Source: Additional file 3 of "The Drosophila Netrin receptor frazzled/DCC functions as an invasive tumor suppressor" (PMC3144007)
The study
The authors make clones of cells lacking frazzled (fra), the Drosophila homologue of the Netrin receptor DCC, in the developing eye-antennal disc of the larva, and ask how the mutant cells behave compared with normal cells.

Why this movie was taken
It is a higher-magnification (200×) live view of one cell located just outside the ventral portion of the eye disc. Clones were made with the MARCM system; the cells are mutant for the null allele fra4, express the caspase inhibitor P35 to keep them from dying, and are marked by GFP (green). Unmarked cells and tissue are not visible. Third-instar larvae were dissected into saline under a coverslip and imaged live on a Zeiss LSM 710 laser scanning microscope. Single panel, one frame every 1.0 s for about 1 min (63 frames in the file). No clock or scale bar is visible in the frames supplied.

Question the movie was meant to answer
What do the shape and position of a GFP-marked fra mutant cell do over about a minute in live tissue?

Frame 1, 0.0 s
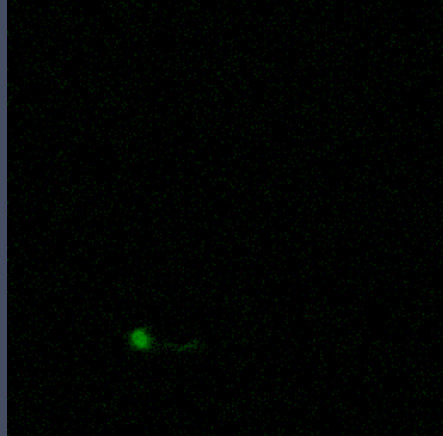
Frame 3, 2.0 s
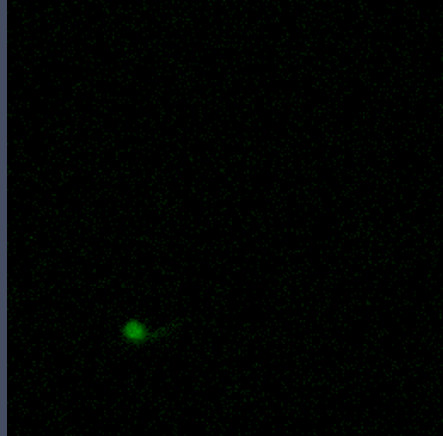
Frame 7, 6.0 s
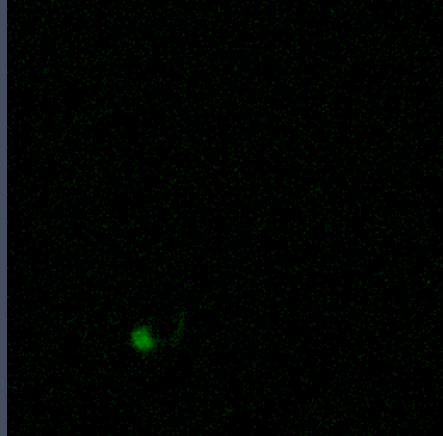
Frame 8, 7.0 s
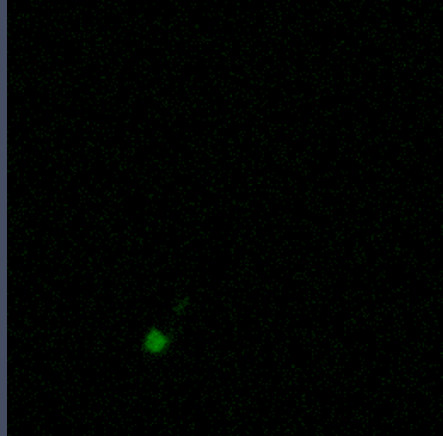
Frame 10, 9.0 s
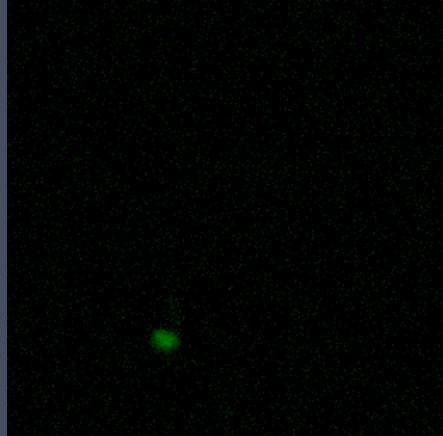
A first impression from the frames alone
The process bends like a flagellum, in both directions and at constant length. Seen: the process hooks one way (6 s), arches the other way (11-14 s), is nearly straight one second later (15 s), carries opposite bends at 28 s, and bends aside again at 39 and 56 s. Whenever it is well in focus its full reach returns to about two to three body-widths (0, 3, 11, 26, 44, 54 s). Established: actin protrusions of this relative length are not normally rebuilt in a second, and eye-antennal disc epithelial cells are not known to carry motile cilia. Inference: the process is a pre-built, flexible structure. Active beating is possible, but thermal or flow-driven flexing is not excluded. A beating extension on a disc-derived cell would be new.

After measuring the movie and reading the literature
Tail on a drifting GFP speck probably flexes passively
In one tailed GFP speck outside a fly eye disc, a thin tail flops to both sides from second to second; the speck is smaller than the cell-like outlines in the nearby clone and moves no differently from Brownian drift, so a floating cell fragment with a soft thread is a better guess than a beating flagellum, though the decisive controls do not exist.

What is missing comes first. No fixed or energy-depleted control, fast movie, stain, P35-only movie or scale bar is available, so why the tail bends is untested. Everything below concerns one tailed object.

The bending is real. The tail hooks one way at 5-6 s, arches the other at 11-14 s and is nearly straight at 15 s. It was traced above control in 23 of 27 well-focused frames; 7 bend one way, 11 the other, 5 are straight. The rms bend is 29 degrees, against 7-11 for planted straight tails. Thirty-six of 63 frames were too dim to trace.

Constant length is only partly confirmed. Twenty of 23 lengths lie within 20% of the median, but the scatter exceeds that of planted fixed-length tails. I expected short tails to be faint ones tilted out of the focal plane; the test found no such relation. Some true change of length, as the authors describe, therefore stays possible.

Beating is not shown. Bends are uncorrelated at one second, but sampling at 1 frame/s would hide a faster beat. Against propulsion, the body does not move significantly along its tail (1.6 +/- 1.2 px, n=20), and nine statistics of its motion all fall inside the range of simulated Brownian motion. With 23 steps that test is weak. In the companion 55x movie the lower free dot predicts 54 px2 per second here, and 56 is measured; the upper dot predicts only 36, below the measured range of 37-69 at its centre. Both free dots drift together while the clone stays fixed.

The body is also small: about 4.5-7 px at 55x, against 9-18 px for six cell-like clone outlines, which may not each be a whole cell. On an assumed scale it is about 2 um wide, its diffusion fits an object of that order, and its thread would be about as flexible as membrane tubules. Vesicle-attached membrane tubes fluctuating in and out of focus are the closest published match.

My best explanation is a floating GFP-filled fragment with a soft thread, at about 65%. A small living cell with a changing process (15%), flow-driven flexing (12%), a flagellate parasite (4%) and a fly cilium (2%) remain. Fly motile cilia are known only in sperm and chordotonal neurons. All seven figures and the still were opened; none shows the live object's tail or motion plotted. The modest consequence is a caution: these two movies alone do not distinguish active migration from passive movement. The fixed-tissue evidence for basement membrane loss is not addressed here.

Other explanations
1. Flow-driven flexing of the same passive thread (12%; may add to thermal motion). For: 2 of 2 free dots at 55x drift right while the clone does not. Against: tail direction changes 19 deg rms per second (n=18 steps). 
2. Small living cell with an extending and retracting process, the authors' reading (15%). For: GFP-marked and near the clone; tail length does vary, with 2 short frames of 23, one of them with a bright base. Against: 20 of 23 lengths within 20% of median; shape reverses within 1 s; motion not distinguishable from Brownian. 
3. Contaminating flagellate (4%). For: round body, single tail; such parasites occur in flies and laboratory stocks. Against: no detectable propulsion, step along tail 1.6 +/- 1.2 px (n=20); authors checked motile GFP clones for autofluorescence. 
4. Motile cilium on a fly cell (2%). Against: motile cilia confined to sperm and chordotonal neurons; no propulsion; axonemes are much stiffer (established). Not excluded by sampling at 1 frame/s. 
5. Noise or tracing artefact (2%): against, control side and planted tails.

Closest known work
Nearest: PMC4956757 (opened, passages): membrane nanotubes joined to a vesicle fluctuate in 3D and pass transiently through the confocal plane. Same behaviour; differs in being synthetic vesicles. What is left as new is only one example of a similar-looking thread on a GFP-marked body from a fly disc preparation.
PMC3144007 (opened; source): same object, read as extending and retracting projections of a migrating cell; bending and passive motion not discussed in the text searched.
PMC5705721 (opened, passages): ER tubule persistence length 3.0-4.7 um; intracellular.
PMC11257967 (opened, passages): protrusions can be flexible and shed as vesicles; apoptotic bodies are cell fragments.
PMC6367277 (opened, passages): fly motile cilia only in sperm and chordotonal neurons.
PMC3639215 (opened, passages): trypanosomatids in Drosophila.
PMC5843272 (opened, passages): Fra overexpression induces actin protrusions in disc epithelia; opposite manipulation.

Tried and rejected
First tracer hit its radius limit in nearly every frame; discarded, redone with a stricter penalty and planted tails. 'Short tails are faint because tilted out of plane': tested, not supported; withdrawn. 'Diffusion shown by a linear MSD': narrowed, because it is linear only to 4 s with 23 steps and flattens afterwards. 'Both dots jitter as predicted': narrowed to the lower dot; the upper is lower. 'Slow directed drift in this movie': within Brownian range, not proved. Clone outlines: first estimate 14-24 px revised to 9-18 px (6 seeds chosen by eye; the cropping window could truncate the largest). Body tracking fails in dim frames. Tail-first propulsion: 1.6 +/- 1.2 px, not significant. Repeated frames: none. Searches for floating tailed fragments in fly dissections found nothing direct.

